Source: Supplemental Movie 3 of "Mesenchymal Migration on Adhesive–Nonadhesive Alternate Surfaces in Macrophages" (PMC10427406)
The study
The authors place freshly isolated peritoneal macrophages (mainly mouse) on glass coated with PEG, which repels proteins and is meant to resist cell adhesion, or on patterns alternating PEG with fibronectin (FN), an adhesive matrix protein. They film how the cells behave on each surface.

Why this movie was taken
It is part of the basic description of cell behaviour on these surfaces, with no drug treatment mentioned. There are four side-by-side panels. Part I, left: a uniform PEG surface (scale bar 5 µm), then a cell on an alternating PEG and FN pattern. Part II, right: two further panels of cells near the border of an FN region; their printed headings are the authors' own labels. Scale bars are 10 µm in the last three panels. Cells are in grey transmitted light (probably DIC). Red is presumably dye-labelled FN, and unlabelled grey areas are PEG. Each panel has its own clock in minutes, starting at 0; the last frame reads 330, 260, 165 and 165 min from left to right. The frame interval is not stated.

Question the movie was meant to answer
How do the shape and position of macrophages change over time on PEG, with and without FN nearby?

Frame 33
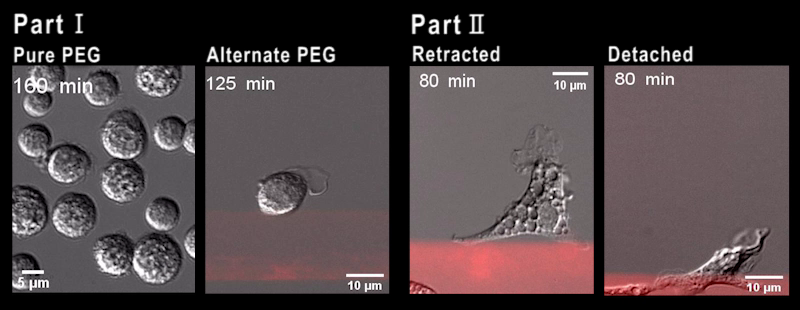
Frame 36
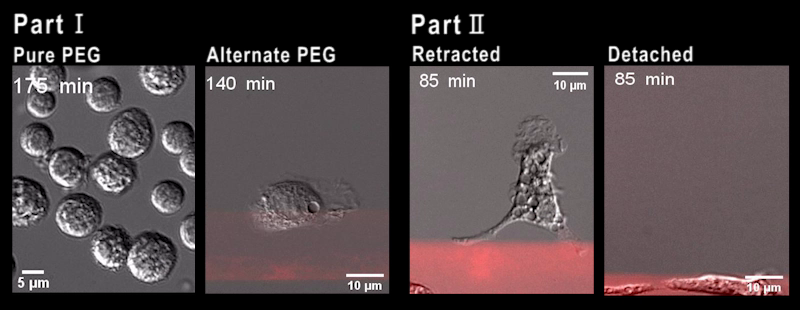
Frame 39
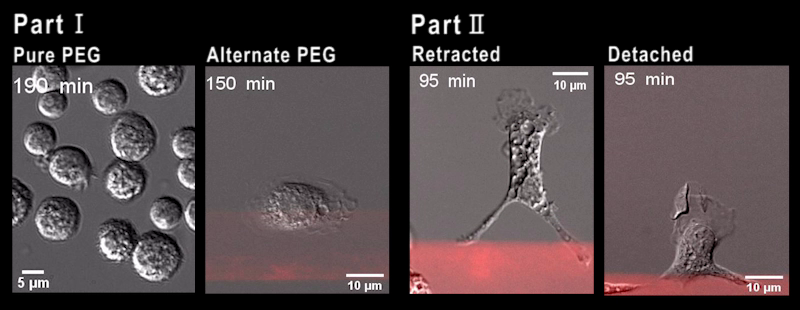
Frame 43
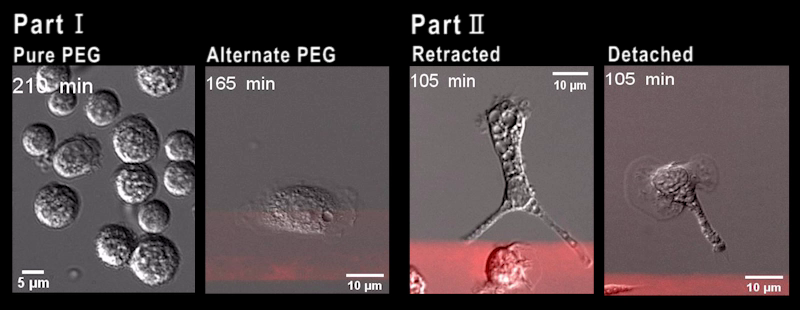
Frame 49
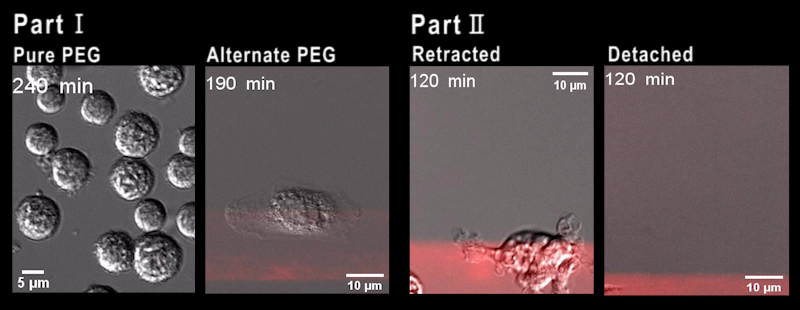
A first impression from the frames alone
A macrophage releases its last visible fibronectin foot, still fans a wide lamella over PEG, then crumples and is lost. Seen: the front runs out on PEG at 95-100 min. At 105 min the tail tip is free of fibronectin, yet a thin, rounded lamella about 25 µm wide surrounds the body. By 110 min the cell is crumpled, by 115 min compact, and at 120 min out of view. Cells on uniform PEG never make such a sheet in 330 min. Inference: prior fibronectin contact may leave the cell briefly primed for spreading (active integrins, Rac, or fibronectin carried on its surface), so it can spread on PEG for minutes without an anchor. The sheet could also be a last unfolding after the rear tension is released. Either way, losing the anchor seems to precede losing PEG contact. This is one cell, sampled every 5 min.

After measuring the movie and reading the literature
A released macrophage stays spread briefly, then rounds
After its tail pulls off the sticky stripe, a macrophage on a non-stick coating still shows a wide thin skirt for one time point, then crumples and disappears; the paper already shows this cell and reports that such cells take about 12 minutes on average to round up.

A macrophage reaching from a fibronectin stripe over non-adhesive PEG loses its thick foothold yet remains spread for one time point, then crumples. No available image tests why: signalling, tension and contact with PEG were not recorded, and a fine tether cannot be excluded.

The first reader described the sequence correctly. At 100 min the tail still reaches fibronectin. At 105 min it has recoiled about 6 um from the stripe while a thin rounded sheet surrounds the body. The fan is about 27 um wide by the printed bar, perhaps 22 um by the Movie 1 bar. The cell is crumpled at 110 min, compact at 115 and gone at 120. Each time point is shown twice, so the released, fanned state is one image of one cell.

Across release the sheet grows 1.4 to 2.2 fold at every threshold tried. That looked like a response to release, but a wider test went against it. The same cell, still anchored, made equally large sheets at 10, 50 and 55 min, with a jump as large from 45 to 50 min. An independent cell in Movie 1 kept two lamellae just after its rear left fibronectin but shrank throughout. So brief persistence is seen in two cells, and sheet growth in one of the two measured. Ordinary ruffling suffices.

Whether the cell was anchorless is uncertain. A clear filament trails from the tail, and a faint line seems to continue to the stripe. It exceeded 70 matched null lines, but it was picked by eye and a blind search missed it.

The main point is already published. Figure S2D prints this released, fanned cell, and the text reports 11.9 +/- 5.8 min, N = 20, from detaching to rounding, concluding that spreading cannot be maintained without fibronectin connection. Figure 1 scores detached cells, and the simulation shows detachment, rounding and re-adhesion. Figure and movie clocks disagree for these images, so fine timing is unsafe.

Cells on uniform PEG show only ruffles and spikes, which agrees with the authors' view that prior fibronectin adhesion is needed. That adhesion signalling or podosomes outlast the anchor is inference. Tension release has precedent in neutrophils, but nothing here favours it over ruffling. What remains is a small unmeasured detail of a reported event; contact-sensitive, faster imaging of many detaching cells would settle it.

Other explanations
1. Ordinary ruffling that happened to be large in the released frame. For: equal sheets and jumps while anchored; the independent cell shrank. Against: the rise coincides with release, n = 1. About 0.6.
2. A retraction fibre still links the cell to FN at 105 min. For: clear filament and faint continuation. Against: post hoc, not found blind; the thick tail has recoiled. About 0.4.
3. Sheet lifted or unfolding rather than attached. For: the cell leaves within 10-15 min and DIC cannot show contact. Against: thin in-focus margin; SEM and poking show that PEG parts of still-anchored cells adhere, which does not cover released cells. About 0.3.
4. Tension release drives spreading. For: decreased tension gives uniform actin-assembly activation in neutrophils (background statement). Against: a check and the second cell. About 0.25.
5. FN carried by the cell. For: stray red patches on PEG in Movie 11. Against: no red here, weak test. About 0.15.
6. Display splice: excluded by Movie 1 and Figure S2D.
Rivals 1-5 can coexist.

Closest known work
PMC10427406 (source, opened) is nearest: same cell in Figure S2D, same delay before rounding, same FN prerequisite. Left over: only the sheet's size at release, which is not exceptional for this cell. PMC4900667 (opened at passages): membrane tension restrains actin assembly in neutrophils, and lowering it activates assembly uniformly; different cell, no PEG, no detachment. PMC6863396 (search opening only): tension and rear retraction; concerns the rear. PMC3086868 (search opening only): keratocytes on low adhesion are small and round; agrees with rounding, different cell. From memory, not found in one search: W.-T. Chen's report that tail detachment induces fibroblast spreading; a lead, not a test.

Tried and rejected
Sheet doubling as a special response to release: weakened; equal sheets and jumps occur at 10, 50 and 55 min while anchored, and the second cell shrinks. Doubled frames as extra evidence: rejected. Movie 1 as an independent repeat: rejected, same cell. Red signal on the cell: none. Blind tether search: not significant; only the post hoc line test was positive. Two scripts printed nothing and were rerun smaller. Five searches found no macrophage report of sheet expansion on detachment; not proof of absence.

